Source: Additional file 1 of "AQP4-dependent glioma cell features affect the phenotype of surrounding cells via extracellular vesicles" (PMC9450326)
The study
The authors transfect the human glioblastoma cell line U87 with one of two AQP4 forms, M1 (forms tetramers) or M23 (assembles into orthogonal arrays of particles, OAPs), keep the cells without serum, and study the cells, the vesicles in their medium and how other U87 cells respond to those vesicles.

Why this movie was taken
It is part of the closer look at the surface and membrane protrusions of living U87 cells expressing M23-AQP4 (labelled "M23", "u87" in the frames). Single panel, phase contrast in grey; no fluorescent marker, so AQP4 itself is not visible. 13 frames, 10 min apart, from 0 to 120 min; the printed clock runs from 0h 00m 01s to 2h 00m 00s. Printed scale bar 10 µm. The caption says 20× magnification, but the frames say 40×. The printed round counter runs to 25, so alternate rounds may have been left out.

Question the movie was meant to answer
Do the membrane protrusions of these cells and the material around them change over two hours, and if so how and when?

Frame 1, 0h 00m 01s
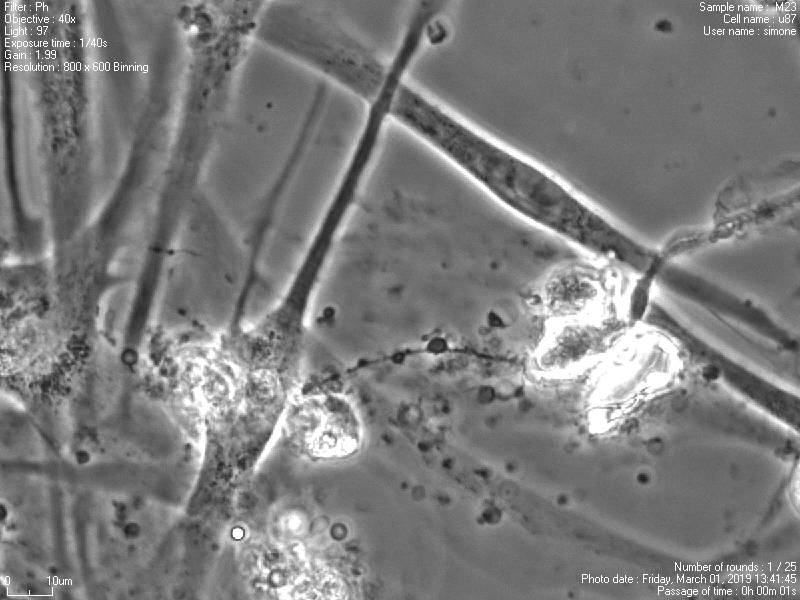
These U87 glioblastoma cells are mesenchymal-like: a granular body holds the nucleus and organelles, and long processes, supported by microtubules and actin, grip the substrate and touch neighbours. They have been made to express M23-AQP4, which clusters into arrays in the plasma membrane and lets water cross quickly down osmotic gradients. Glioma cells are known to release vesicles, both small exosomes, too small to resolve here, and micrometre-sized bodies budded from the surface or from dying cells. The movie tests whether protrusions and such bodies change over two hours; phase contrast cannot show where AQP4 sits.

At the start, the culture is a mix of spread and compromised cells. Several straight, smooth-edged processes remain extended and cross one another, so their adhesion and cytoskeleton seem intact. The central cell has a granular, vacuole-like body, with a rounded, highly refractile body about 15 µm wide against its flank, either a large bleb or a neighbouring rounded cell. From beside it, a thin strand carrying swellings up to about 4 µm runs toward a refractile clump, probably rounded or dying cells. The strand could be a vesicle-bearing protrusion, a retraction fibre or a degenerating process. Spherical bodies and debris lie around it, so shedding or cell breakdown probably preceded filming, and serum withdrawal may contribute.

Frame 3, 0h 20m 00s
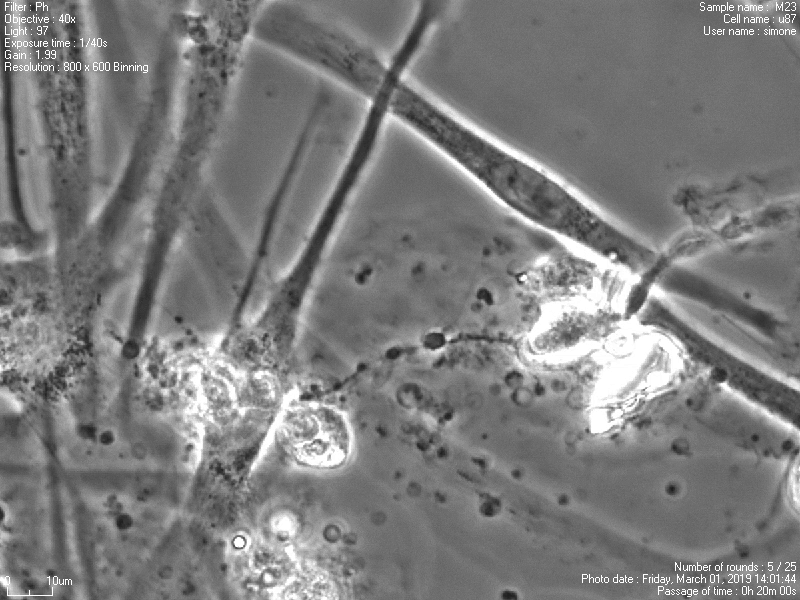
The beaded strand keeps its main swellings in nearly the same order and spacing for 20 minutes while loose bodies around it move. The swellings therefore belong to, or are anchored on, the strand; no bead travels along it or detaches, although the thread already fades between the bead nearest the central cell and the middle bead. A dark double body, probably the same one throughout, shifts by about 12 µm, nearly all in the first 10 minutes, suggesting diffusion or fluid drift of unattached material.

Protrusions are moving too. Beyond the clump, a thin sheet with dark folds along its front slides about 9 µm past a beaded-looking thin process. It is probably the ruffling lamella of a cell outside the field, pushed forward by actin, and not membrane shed by the process, which carries its own oval swelling by 10 minutes. A nearby process end withdraws a few micrometres, while the other long processes hold their courses.

The upper lobe of the refractile clump loses its bright rim; flattening onto the substrate would do this as readily as collapse. A round, bleb-like body becomes visible between the remaining lobes. The flank body rearranges its contents, including a rounded compartment with a curved boundary, without obvious swelling.

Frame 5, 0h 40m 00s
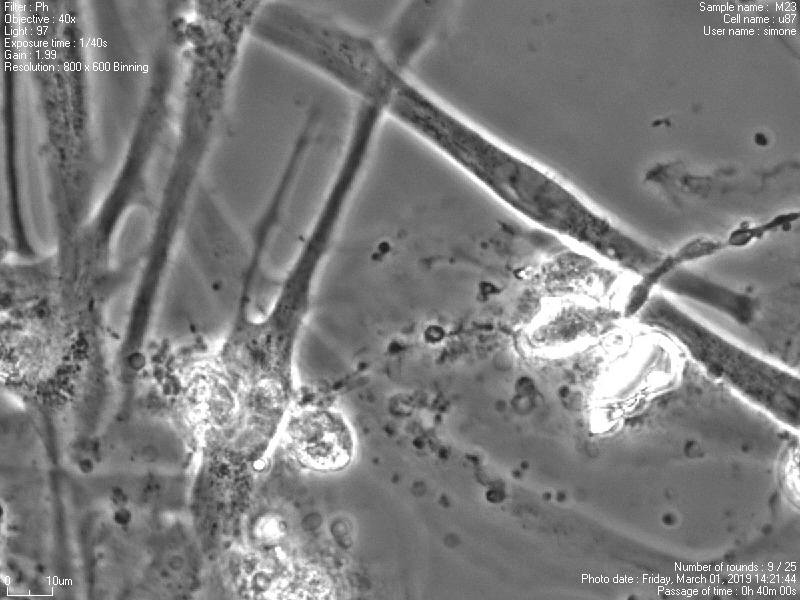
A new process emerges beside the upper lobe of the refractile clump. By 30 minutes it is a narrow, dark tongue roughly 13 µm long, lying against the established long process; by 40 minutes it is kinked and no longer. Together with the lobe's earlier loss of its rim, this suggests that at least one clump cell is spreading, not dying.

Other edges move at the same time. The thin, ruffled sheet advances another 7–8 µm, clearing the thin process it had overlapped, which now shows as a dark, narrow, beaded strand. Its swelling was already present, so the unmasking accounts for part of the change, though the process also narrows. Loss of cytoskeletal support under membrane tension (pearling) or packed cargo could make such beads. The nearby blunt process end retracts about 6 µm and broadens at its tip.

The first strand keeps its beads in place, but the thread between the bead nearest the central cell and the middle bead is no longer resolved, through breakage or thinning. The corner between the central cell's two branches becomes a smooth concave arc without deepening, consistent with cortical tension rounding the edge. A refractile sphere, probably the same one, moves about 18 µm in two similar steps to the cell's bright flank; nearby bodies move less, so drift or surface transport remains possible.

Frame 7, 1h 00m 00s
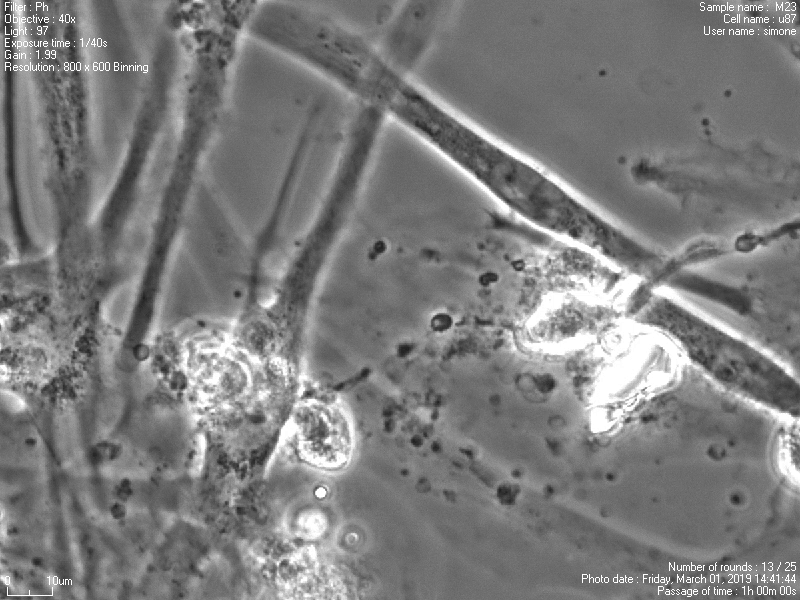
The refractile sphere proves to be only loosely held: it stays at the central cell's flank for 10 minutes, then by 60 minutes apparently the same sphere lies about 15 µm away, clear of the cell. A pause followed by departure fits weak, reversible adhesion and drift better than steady surface transport, and argues against uptake.

The central cell fills part of the notch between its two branches. The concave edge holds at 50 minutes, then advances roughly 4–6 µm as granular cytoplasm occupies its base, so the cell can extend this margin within 10 minutes. Dark granules, probably vesicles or lysosomes, stand out in a band low in the body, although a focus shift sharpens some structures and blurs the thicker branch.

The new process beside the clump advances only about 4–5 µm and its tip forks, as if exploring before committing to growth. The ruffled sheet beyond it also slows, gaining about 4 µm, and the blunt process end barely retracts.

The beaded strand remains discontinuous: a dark rod stays near the central cell, the gap to the middle bead persists, and the main bead is displaced about 3 µm. Thinning or breakage is likely. On the second strand, the swelling rounds up while the adjoining stretch pales and frays, supporting pearling or degeneration over release.

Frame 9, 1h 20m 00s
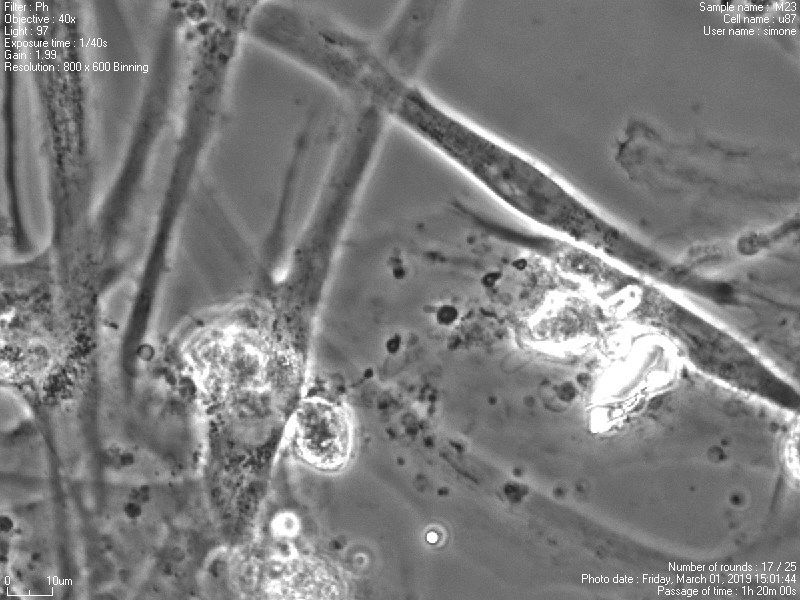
The middle bead of the first strand comes loose. At 70 minutes it is still linked to the main bead; by 80 no thread is resolved on either side, and the gap between the two beads has widened from about 10 to nearly 14 µm. The strand is therefore breaking into separate bodies 3–4 µm long, whether by degeneration or as a form of vesicle release. The rod on the central cell becomes a terminal bead on a fine thread and keeps its place.

The process near the refractile clump lengthens by about 7 µm, mostly after 70 minutes, with fine spikes at its tip, consistent with actin-driven extension; sharper focus may contribute. The ruffled sheet creeps forward a few micrometres with folds along its front. The nearby blunt process end withdraws about 4–5 µm, and fine fibres, probably retraction fibres, now extend beyond it. Growth and retraction thus run side by side.

The central cell's cytoplasm fills the notch between its upper branches by roughly another 6 µm, nearly all before 70 minutes, then stops, so filling comes in bursts, probably as cortical tension eases or new adhesions form. The apparently same refractile sphere travels about 19 µm, then 8 µm, while a neighbouring sphere moves the opposite way, so local drift explains this better than uniform flow. The rounded flank body does not swell.

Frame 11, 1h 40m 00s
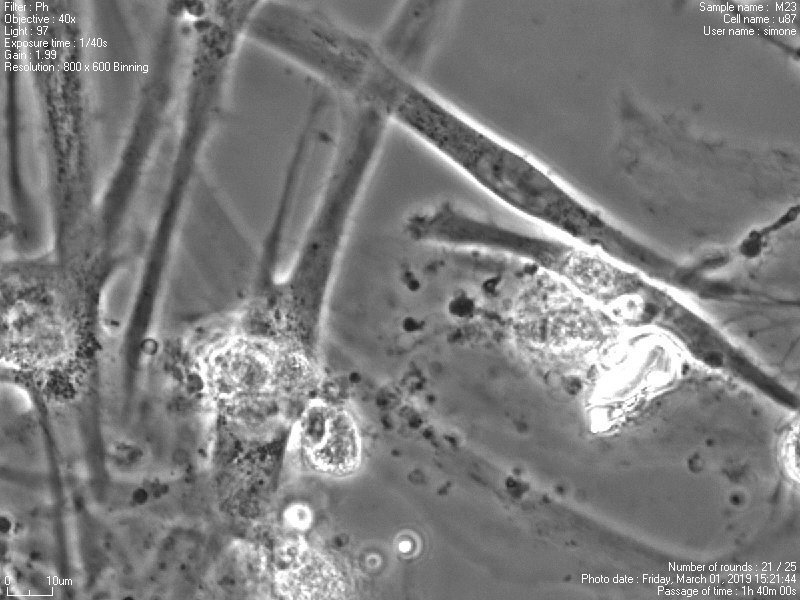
The process near the refractile clump now grows quickly, so last interval's lengthening was probably more than better focus. Its tip advances roughly 8–10 µm by 90 minutes and about 2 µm more by 100, while the shaft widens and the tip becomes ragged and ruffled, consistent with actin-driven protrusion. Behind it, the upper lobe becomes a compact granular body continuous with the shaft, probably the process's own cell body. The middle lobe does the opposite: it loses its bright rim and slumps into a broad, ragged, granular mass, as a dying cell losing its volume or membrane integrity might. Neighbours in one clump thus appear to have different fates.

The loosened middle bead leaves the old line of the strand, moving about 4 µm by 90 minutes, and its short tail swings round, so it is no longer held on a taut thread. The main bead shifts nearly 4 µm and its projected area grows by about a third, through swelling or fusion, with focus possibly contributing. The central cell's terminal bead is drawn about 4 µm toward the body by 90 minutes, then holds, favouring tether retraction over release.

The central cell's notch stays put and its granular body shifts 1–2 µm toward the flank body. A curved boundary around a rounded compartment, seen in the flank body at the start and then obscured, is sharp again from 90 minutes. The second strand's bead stays anchored.

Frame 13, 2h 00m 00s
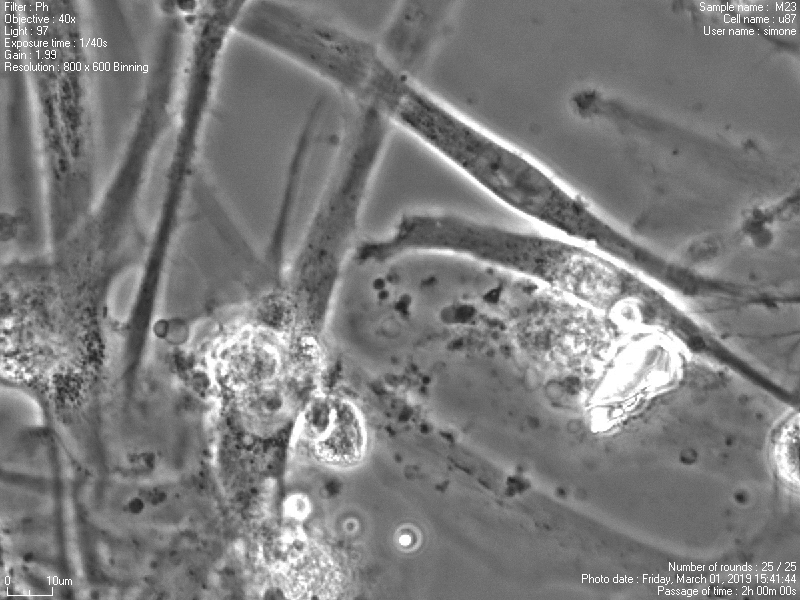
The process beside the refractile clump keeps growing and nearly reaches the central cell's branch. Its tip advances roughly 7 µm by 110 minutes, broad and pale with fine spikes, then 4–6 µm more as a narrow, dark, curved tip. That sequence fits exploratory actin-driven spreading followed by consolidation, but contact is not certain. The shaft joins the compact granular body, while the collapsed lobe beside it stays ragged beyond a bright margin.

The ruffled sheet beyond the clump resumes its advance after pausing, its leading corner moving about 11 µm, more than half of it after 110 minutes. That corner becomes a dark, compact tip on a narrow shaft along one edge, while faint sheet remains behind, so the cell seems to be concentrating its protrusion into a process. The blunt process end is now a taper with fine fibres beyond it.

The freed middle bead moves another 5 µm with its tail turned further round, which fits a body tumbling free of its thread. The main bead gains a paler round body against its side, a bleb or a neighbour overlapping it. The second strand's swelling becomes lobed by 110 minutes and an irregular cluster by 120 with a paler round body attached; fragmentation or shedding is possible, but no detachment is caught there.

The central cell fills its notch by about 3 µm more. The flank body does not swell, and the main refractile sphere stays nearly still.

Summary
U87 glioma cells hold long processes out with microtubules and actin anchored by adhesions; where that support fails, membrane tension can pearl a process into beads. At the start, straight crossing processes coexist with a beaded strand, a refractile clump and loose bodies, so some breakdown preceded filming. The first strand then comes apart: its thread has a gap by 40 minutes, its middle bead is cut off on both sides by 80, and that bead leaves the line and turns freely from 90. A second strand, already swollen at 10 minutes, becomes an irregular cluster by 120. Meanwhile other cells protrude. A thin, ruffled sheet, probably a lamella from outside the field, advances more than 30 µm over two hours. A process emerges beside the clump by 30 minutes, barely lengthens until 70, then almost reaches the central cell's branch; its own lobe of the clump spreads while the middle lobe collapses after 80. A blunt process end retracts about 15 µm by 90 minutes, leaving fine fibres. The central cell fills the notch between its branches in bursts after 50. Free spheres drift and pause with no sign of uptake. M23 arrays have been reported to alter F-actin and cell shape and to trigger apoptosis in glioma cells (earlier work cited in PMC11351575), which would fit the breakdown, but AQP4 is invisible here and there is no comparison cell.

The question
Yes, both the protrusions and the material around them change, but the movie answers how and when only partly. Growth is shown in the sheet throughout, with a pause from 80 to 100 minutes, and in the new process from 30 minutes, fastest after 70. Retraction of the blunt end is clearest from 10 to 40 and 60 to 90 minutes. The first strand loses continuity between 20 and 80 minutes, and separation of its middle bead between 70 and 90 is the clearest case of a strand becoming a free micrometre-sized body. In apoptotic monocytes, beads are sheared from strings in this way to form apoptotic bodies, although the neuronal and epithelial lines tested did not make such strings (PMC4490561), so the parallel is only suggestive. Loose bodies shift throughout; a refractile sphere reaches the central cell by 40 minutes and leaves it by 60. Small vesicles such as exosomes cannot be resolved. Ten-minute intervals and focus changes leave the mechanisms open, and one field of M23 cells cannot show that M23 causes these changes.

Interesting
First, the new process runs beside an established one before veering toward the central cell, at about 0.5 µm per minute over the last hour. This could be contact guidance or a search for a partner. I am confident of the growth but not of the guidance. Actin and membrane labels, adhesive micropatterns and many tracked processes would test it.

Second, the central cell's granular body shifts about 5–7 µm, sideways toward the flank body and slightly toward the upper branches, over two hours, mostly after 40 minutes, as the notch fills and the longer upper branch broadens. Contents may be redistributing before migration; I am moderately sure, because focus also changes. Nuclear and microtubule labels with z-stacks, plus myosin inhibition, would test this.

Third, within one clump the upper lobe spreads and sends out a process while the middle lobe collapses, and a beaded strand that ran to the clump breaks up. The strand may belong to the dying cell, so that its beads are apoptotic bodies; I am unsure, because its origin was not filmed. Annexin V, a caspase reporter and a membrane dye in M1, M23 and control cells could separate death-driven beading from retraction fibres or mechanical pearling.

